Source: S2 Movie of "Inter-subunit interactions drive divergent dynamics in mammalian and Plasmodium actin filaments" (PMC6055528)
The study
The authors swap parts of actin between the rodent malaria parasite Plasmodium berghei and rabbit, and test what the swaps do in parasites and in mammalian cells. Sporozoites, the stage transmitted by mosquitoes, use gliding motility, a substrate-dependent locomotion that depends on actin turnover.

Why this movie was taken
It is an example from the motility assays of the PbS4Oc line, in which subdomain 4 of the parasite's own actin 1 (residues 182–263) is replaced by the rabbit sequence; a wild-type sporozoite is shown in a separate movie. By the methods, sporozoites were isolated from mosquito salivary glands, activated in medium with 3% BSA, spun onto an optical-bottom plate and imaged by transmitted light (DIC, 25× objective). There is no fluorescent marker and a single panel. The methods give one frame every 1.5 s for this assay; the movie itself (151 frames) carries no clock or scale bar.

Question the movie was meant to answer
How does a sporozoite with this altered actin behave on the surface over time, and does its behaviour change during the recording?

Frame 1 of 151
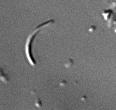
A single *Plasmodium berghei* sporozoite, the mosquito-transmitted stage, lies on the glass as a slender crescent. This curved shape is known to be held by the subpellicular microtubules and the inner membrane complex beneath the plasma membrane. In the standard model, the apical end secretes TRAP-family adhesins that bind the substrate. Dynamic actin filaments in the narrow space under the plasma membrane couple to these adhesins, and myosin A, anchored in the inner membrane complex, drives them rearward so the cell slides forward. These filaments were long thought to be very short, but cryo-tomography of *P. falciparum* sporozoites shows micrometre-long ones that are taken apart at the rear [PMC12019134]. Because the body is curved and chiral, a wild-type sporozoite on a flat surface usually circles, mainly counterclockwise [PMC12884444]. Sustained gliding needs filaments to form and disassemble and adhesions to form and release in step.

In this parasite, rabbit sequence replaces subdomain 4 of actin 1, a part of the monomer that could affect filament contacts or nucleotide-dependent turnover. The experiment asks whether such filaments can still power continuous gliding.

The cell has kept its normal crescent form, so the altered actin has not prevented a sporozoite from being built. Both ends appear in focus, so it is probably lying along the surface. One frame cannot show whether it is gliding, which end is apical, or how firmly it adheres.

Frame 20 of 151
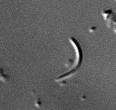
The sporozoite is gliding productively in circles, so filaments made from the chimeric actin can power movement. One end keeps leading, which marks it as apical, and in about 28 s the cell completes roughly one and a half counterclockwise laps. In most steps the rear end follows close to the path of the front, as expected when adhesins travel rearward along the body and release. A cell tethered at one end would swing instead.

Its pace is uneven. It advances a little under half a body length in each of the first two 4.5 s stretches, then travels two to three times as fast for about 9 s. It then stops dead for about 6 s: the front makes no net progress, while the rear first creeps forward, then draws back to where it was as the tail straightens. After that the cell runs on at full speed. Adhesions that are slow to release, or a brief loss of grip, could explain the stall, but wild-type sporozoites also move by stick and slip [PMC8557484], so the swap need not be the cause.

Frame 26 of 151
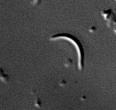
The sporozoite moves in a stick-slip rhythm: it stalls again for most of these 9 s, then slips forward. In the first 1.5 s the body bows more tightly and shifts outward, which looks like part of it losing grip rather than gliding. For the next few seconds the apical end creeps forward by only about a tenth of a body length while the rear tip stays nearly in place and the tail straightens and bends slightly against the body's curve. That deformation suggests that force from the front is pulling on a rear adhesion. In the last 1.5 s both ends advance together by roughly a third of a body length, as expected if that contact let go.

This supports slow adhesion release as one cause of stalling. Chimeric filaments that disassemble too slowly could delay it, but stick-slip gliding is also known in wild-type sporozoites, so this one cell cannot show that the swap is responsible.

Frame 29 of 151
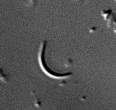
The sporozoite is now gliding continuously rather than stalling. It covers a little over one body length in 4.5 s, sweeping about half a counterclockwise circle. The apical end advances in every 1.5 s step, by roughly 0.4, 0.3 and 0.4 of a body length, and the rear tip keeps pace along the path the body has just occupied. That matching suggests that new front adhesions are bearing force while older ones are carried rearward and released, with no contact holding the cell back for long.

The rear third stays unusually straight through the first two steps, then the body regains a more even crescent. This may be leftover drag on rear adhesions, and the slightly slower middle step would fit, though the difference is small.

The chimeric actin can therefore support fast gliding once the cell is free. This makes the earlier stall look like a temporary failure of adhesion release or coordination rather than a lasting lack of force, although actin and adhesions are not seen directly.

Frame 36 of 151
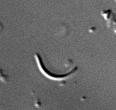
The sporozoite has stalled again, so the smooth run was only a short burst. The apical end advances about a tenth of a body length in the first 1.5 s, then holds almost the same spot for the remaining 9 s. Meanwhile the body shifts around it: the middle and rear briefly swing back and inward as the crescent opens, return within 3 s, and in the last 3 s the rear creeps slightly forward and outward.

The stable front and mobile rear suggest that this time the main hold is near the apical end, unlike the earlier stall, where the rear seemed held. Slow release therefore need not be confined to rear contacts. Possibly the front adhesion stays attached but does not travel rearward because filaments there are poorly organised, turn over too slowly, or fail to pass force to it. The brief backward swing and recovery look like elastic recoil on a partly attached body rather than reversed gliding.

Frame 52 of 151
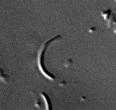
The sporozoite has escaped the front-held stall and is circling persistently, so that stall was reversible. Its apical end leads for about 1.8 counterclockwise laps in 24 s, advancing at every sampled step, and the body retraces nearly the same circle 12 s apart. Any stall must have been much shorter than the last one, though brief pauses could be missed. Pace still varies: the first lap is moderate, and one 3 s stretch in the second is nearly twice as fast.

To sustain this, adhesions probably formed at the front, moved rearward and released repeatedly, with enough turnover of chimeric filaments to supply each cycle. The straighter rear at several points may reflect residual drag. The stalls now look like intermittent failures of coordination, not evidence that the motor is wearing out.

A second sporozoite is edging into view below at roughly a tenth of this speed. It could be gliding slowly or drifting; with most of its body hidden, its leading end cannot be identified.

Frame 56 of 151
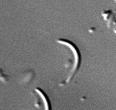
The sporozoite pauses for only about 1.5 s, then resumes fast circling, so a slow step no longer develops into a long stall. At first the apical end advances about a tenth of a body length while the rear tip shifts slightly more and bends inward; it may be loosely attached or lifted. The apical end then covers roughly 0.4, 0.3 and 0.45 of a body length in successive steps, over a body length in 4.5 s and as fast as the earlier burst.

The rear follows the same arc but stays straightened or slightly bent against the curve, which suggests that rear adhesions resist while the front pulls. They must release quickly, since the rear keeps pace. Chimeric filaments can therefore still transmit strong force, with stalls probably depending on when contacts let go.

The second sporozoite's visible tip advances steadily along its own curve while nearby debris stays still. This favours slow gliding over drift and suggests that this end is apical.

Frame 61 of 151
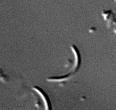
The sporozoite is sustaining its fast glide, covering about two body lengths, or a little over four-fifths of a counterclockwise lap, in 7.5 s without a stall. At this pace the body passes over any fixed spot in under 4 s, so the contacts it began with have all been left behind and replaced about twice over. The chimeric actin can evidently supply these repeated cycles, although filament lifetime is not seen.

Apical steps peak near half a body length, then fall gradually to about a third. In the last two steps the front bends sharply inward while the rear third stays straight, so front and rear grip may be becoming uneven. The rear tip still keeps pace, so this is a mild slowing rather than a held contact.

The second sporozoite's tip creeps by less than a tenth of a body length, mostly early on, so its advance is no longer clearly steady. Cells of the same line can thus differ greatly in speed, though its hidden rear could be holding it.

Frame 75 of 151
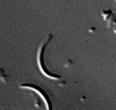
The sporozoite keeps circling, but its fast glide now alternates with brief slow phases in which the rear may hold it back. It completes about 1.6 counterclockwise laps in 21 s. A little past the middle it halts for one 1.5 s step, when both ends move only about a twentieth of a body length, and is back at full speed in the next. In the last 3 s it slows again, and the apical end advances only about a fifth of a body length.

In both slow phases the rear straightens or bends outward, against the body's curve, most strongly at the end. The front is probably pulling against rear contacts that release late. The tail is also straight during faster movement, so a bend alone does not predict a stall. The immediate recovery after the first halt again argues against progressive motor failure.

The second sporozoite's tip moves forward along its own arc, by a quarter of a body length in total. This restores the case for slow, directional gliding, at less than a tenth of the first cell's speed, although its rear remains hidden.

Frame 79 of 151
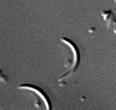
The sporozoite has broken out of the slow phase and returned to fast gliding, covering a little over one body length, about half a counterclockwise lap, in 6 s. The apical end first advances by less than a tenth of a body length, then by roughly a quarter, and by a little over a third in each of the last two 1.5 s steps. As the slow phase ends, the outward-bent tail unbends and its tip shifts slightly farther than the front. In the third step the rear again travels slightly more than the front, as if catching up.

This order fits late release of a rear contact better than a gradual rebuilding of force: the chimeric filaments probably kept pulling while that contact held. However, a simultaneous rise in motor output would look similar. The rear third remains straight even at full speed, so some drag may persist.

The second sporozoite's tip creeps only a few hundredths of a body length, too little to confirm gliding here.

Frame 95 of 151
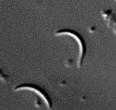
The sporozoite is still alternating gliding with stalls, and it also slips backwards once. It completes roughly 1.1 counterclockwise laps in 24 s, compared with 1.8 over an equal earlier interval. After two fast steps both ends retreat along the track by about 0.3 of a body length within 1.5 s, so the whole cell slides back instead of pivoting; it makes up the lost ground over the next two steps. Elastic recoil after a contact ruptures, or a brief spell of the back-and-forth movement over one adhesion known as patch gliding [PMC8557484], could do this.

After about 4.5 s of fast gliding it then stalls for about 7.5 s. The front gains only about a tenth of a body length, while the rear first draws back by about a fifth and later creeps forward again, so front adhesions probably hold while the rest remains mobile. The front stops beside a small fixed particle, so a local obstacle or sticky patch could contribute, besides slow filament or adhesion turnover.

Gliding then resumes at moderate to fast speed for 4.5 s, until in the last 1.5 s the front retreats slightly and the tail swings outward. This second recovery from a front-held stall again argues against progressive motor failure.

The second sporozoite's tip creeps steadily along its arc, by just under a tenth of a body length, consistent with slow gliding.

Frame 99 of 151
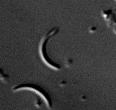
The sporozoite stalls briefly with its front held, then breaks free into a glide that slows step by step. In the first 1.5 s the apical tip hardly moves while the rear pushes forward by about a tenth of a body length and the body bows outward just behind the front, as expected if the rest of the cell still drives against a fixed front contact. The front then jumps roughly 0.4 of a body length, with the rear matching it, followed by about 0.3 and 0.15. Sudden release of that contact, perhaps helped by elastic recoil of the bent body, could explain the burst.

In the last two steps the rear outruns the front, so the slowing is unlikely to come from a held tail. More probably, front contacts are again passing rearward too slowly. The front is nearing a fixed particle, so a local cause remains possible. The faint rear end lies along the DIC shear axis and need not be lifted.

The second sporozoite's tip creeps only a few hundredths of a body length.

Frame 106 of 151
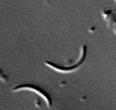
The sporozoite finishes a short burst of fast gliding, then stalls for about 7.5 s. Its apical end advances roughly 0.3 of a body length in each of the first two 1.5 s steps, with the rear following, but gains only about a tenth over the rest of the interval. The front passes the fixed particle at full speed, so the slowing in my last note was not the particle stopping it, although the middle of the body now lies beside it and might stick there.

In the stall the rear tip shifts slightly more than the front, partly sideways and outward, while the rear third stays straight. A firmly fixed rear is therefore unlikely. Contacts at the front or middle probably hold without being carried rearward, as slow filament turnover or poor force coupling could cause. Creep in both ends suggests weak or poorly coordinated traction, not full motor arrest.

The second sporozoite's tip again creeps only a few hundredths of a body length, while its rear bends more sharply, perhaps from uneven grip.

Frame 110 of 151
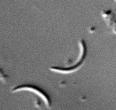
The sporozoite remains in the slow phase but is creeping rather than stopped. Its apical end moves forward in every 1.5 s step and gains about a tenth of a body length in 6 s, less than a tenth of its earlier fast pace. With the preceding stall, this slow phase has lasted about 13 s, the longest so far, and whether the cell recovers will test the case against progressive motor failure.

The rear tip travels slightly farther than the front, partly forward and partly outward, while the rear third stays straight. The tail therefore seems loosely held and can swing sideways. Forward creep also means that the middle is not stuck fast beside the particle. Probably some force still reaches the front or middle contacts, but these pass rearward slowly. Slow turnover of chimeric filaments, too few engaged filaments or drag at the particle could each explain this.

The second sporozoite's tip again moves only a few hundredths of a body length.

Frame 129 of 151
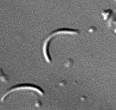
The sporozoite has recovered fully from its longest slow phase and is circling persistently, completing about 2.5 counterclockwise laps in 28.5 s. It breaks free within the first 3 s and runs at moderate speed, broken only by one step of 1.5 s in which it hardly advances. It then speeds up to about half a lap in 4.5 s, matching its fastest earlier gliding. This passes the test set by the last stall: the motor was not wearing out, and chimeric filaments can still support repeated cycles of adhesion and release.

The body passes the small particle twice more at speed, so the particle alone is unlikely to have caused the stall. The rear is often straight during fast gliding, probably from tolerable drag; its thinness at times may reflect a focus shift.

The second sporozoite's rear is now clearly following its front. Both ends advance by about a fifth of a body length in the last 9 s, confirming slow gliding, perhaps after a rear contact loosened.

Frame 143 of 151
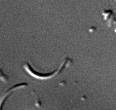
The sporozoite stops circling counterclockwise because its body lifts and flips over, and it then swings about its held tail instead of gliding. Its apical end first glides about half a body length in 3 s, then gains less than a fifth in 4.5 s. In the next 1.5 s the whole body blurs and its middle crosses to the other side of the line joining its two ends, which shift far less than a half lap would require; 1.5 s later the curvature is inverted.

For the following 4.5 s the presumed rear tip stays sharp and almost fixed while the front is blurred, so the front has probably risen off the glass. The front then swings up, still out of focus, and within 1.5 s probably sweeps to the opposite side of the tail and lands against the second sporozoite. Such waving, with one end attached, is a known non-productive movement of sporozoites [PMC8557484]. Only in the last 1.5 s does the tail move too, by about 0.4 of a body length, as the inverted body turns clockwise. The ends are identified by continuity, so their identity is likely rather than certain. The motor may still work while front adhesions fail to form; whether chimeric actin contributes is unknown.

The second sporozoite keeps gliding slowly counterclockwise, its rear advancing about 0.4 of a body length as its front leaves view. The first cell touches or overlaps that rear for about 3 s, after its inversion, so contact did not trigger it.

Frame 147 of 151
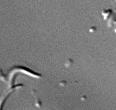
The sporozoite loses grip at its front, rolls over and regains, at least for now, the curvature of its usual turning direction. For 3 s it makes little net progress: its rear swings inward by about a fifth of a body length and returns while the front half hardly moves, so the rear is loosely held. In the next 1.5 s the presumed apical end blurs as it rises off the glass, and the rear tip advances about a quarter of a body length. In the last 1.5 s the curvature has reversed and the rear advances similarly, but the front half is still faint and soft beside the crisp rear half, so it has probably not settled back on the glass.

This visible lift-off strengthens the earlier inference of a flip. The rear's advance suggests that middle contacts kept driving the cell, though the roll itself could also displace it. The new curve would suit counterclockwise gliding, the direction that wild-type sporozoites also strongly favour [PMC12884444], but no gliding along it is seen.

The front now overlaps the second sporozoite's rear, which has crept forward less than a tenth of a body length; the roll began before this overlap.

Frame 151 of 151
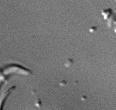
The sporozoite is now losing its hold on the glass and no longer glides. Its rear advances about a fifth of a body length in the first 1.5 s and about a twentieth in the next. It then shifts slightly back and sideways, with no net progress over the last 3 s. Meanwhile the front half broadens and blurs further, then the rear follows, while nearby particles and the second cell's rear stay sharp. The body has therefore probably risen out of focus from front to back, perhaps still tethered somewhere; its front end now reaches the edge of the view and cannot be followed.

Front adhesions probably failed to form or hold, leaving nothing for the motor to push against. Chimeric actin could contribute, but wild-type sporozoites also detach, and reattachment cannot be excluded because the movie ends here.

The second sporozoite's rear advances steadily, by about 0.15 of a body length in total, so the same chimeric actin still supports slow gliding beside it.

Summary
A sporozoite glides when actin filaments beneath its membrane link myosin A to surface adhesins, which are carried rearward and released. Here, filaments made from chimeric actin 1 supported about 200 s of intermittent circling, although the movie shows only whole-cell motion. The main cell made about 12 counterclockwise laps in that time. It completed about one and a half laps by 28 s, including a 6 s stall at 18–24 s, and stalled again at about 29–36 s with its rear seemingly held, and at 44–52 s with its front held. It then circled persistently with briefer slow phases, peaking at about two body lengths in 7.5 s (82–90 s). At about 120 s it slipped back by roughly 0.3 of a body length, and at 128–135 s it stalled with its front held. The longest slow phase, from 150 s, lasted about 13 s and was followed by about 2.5 laps by 192 s. Around 200 s its body lifted and its curvature inverted, and for several seconds its front probably waved about an attached tail before the cell turned clockwise. It rolled again at 216–219 s and by 225 s had blurred, probably lifting from the glass. A second sporozoite, visible from about 63 s, glided slowly.

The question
The movie answers partly. It clearly shows that a sporozoite with this actin can glide productively in repeated circles, sometimes fast (frames 1–13, 36–52, 53–69, 111–131). Its behaviour does change: gliding alternates with reversible stalls (frames 13–17, 20–25, 29–36, 86–91, 101–110) and one backward slip (frames 81–82), then gives way to inversion, swinging about one end and loss of stable attachment (frames 134–151). Full recovery after the longest slow phase argues against steady motor decline, so the late change looks more like failing adhesion. The wild-type cell in the companion movie also circled counterclockwise, about 10 laps in 101 frames (150 s if taken at the same rate), but never stalled for more than a single frame. In the main cell here, about a third of front-end steps before the flip were shorter than a tenth of a body length, against one in a hundred in the wild-type cell, while its free-running steps were at least as long. The difference therefore lies in continuity and not in top speed. With one cell of each kind, the movies cannot show that subdomain 4 is the cause, and neither shows actin or adhesions.

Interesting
1. Stalls differ in which part of the cell seems held: the rear in frames 20–25, the front in frames 29–36 and 86–91. Adhesion may fail separately at each end. Other work links the adhesin TREP to cohesion at the front and TRAP to the rear [PMC8557484], and a rear that releases late straightens the body of sporozoites with a tagged LIMP protein [PMC5438254]. I am moderately confident of the pattern, but not of its cause. Reflection interference or traction force microscopy, in wild type and PbS4Oc, could locate the contacts.

2. The flip preceded the clockwise turn, and a second roll briefly restored the earlier curvature (frames 134–147). Turning direction may depend on which side of an asymmetric cell faces the glass. I am fairly sure it rolled, less sure of this link, because the clockwise turn was mostly swinging and not clean gliding. Three-dimensional imaging with an apical marker could test it.

3. Two neighbouring cells differed about tenfold in speed through much of frames 36–110, yet the slow one later sped up (from about frame 123) while the fast one lost its hold (frames 134–151). Activation or adhesion strength may vary between cells. The difference is clear; its cause is a guess. Tracking many cells for longer, with calcium reporters and detachment under flow, could test this.

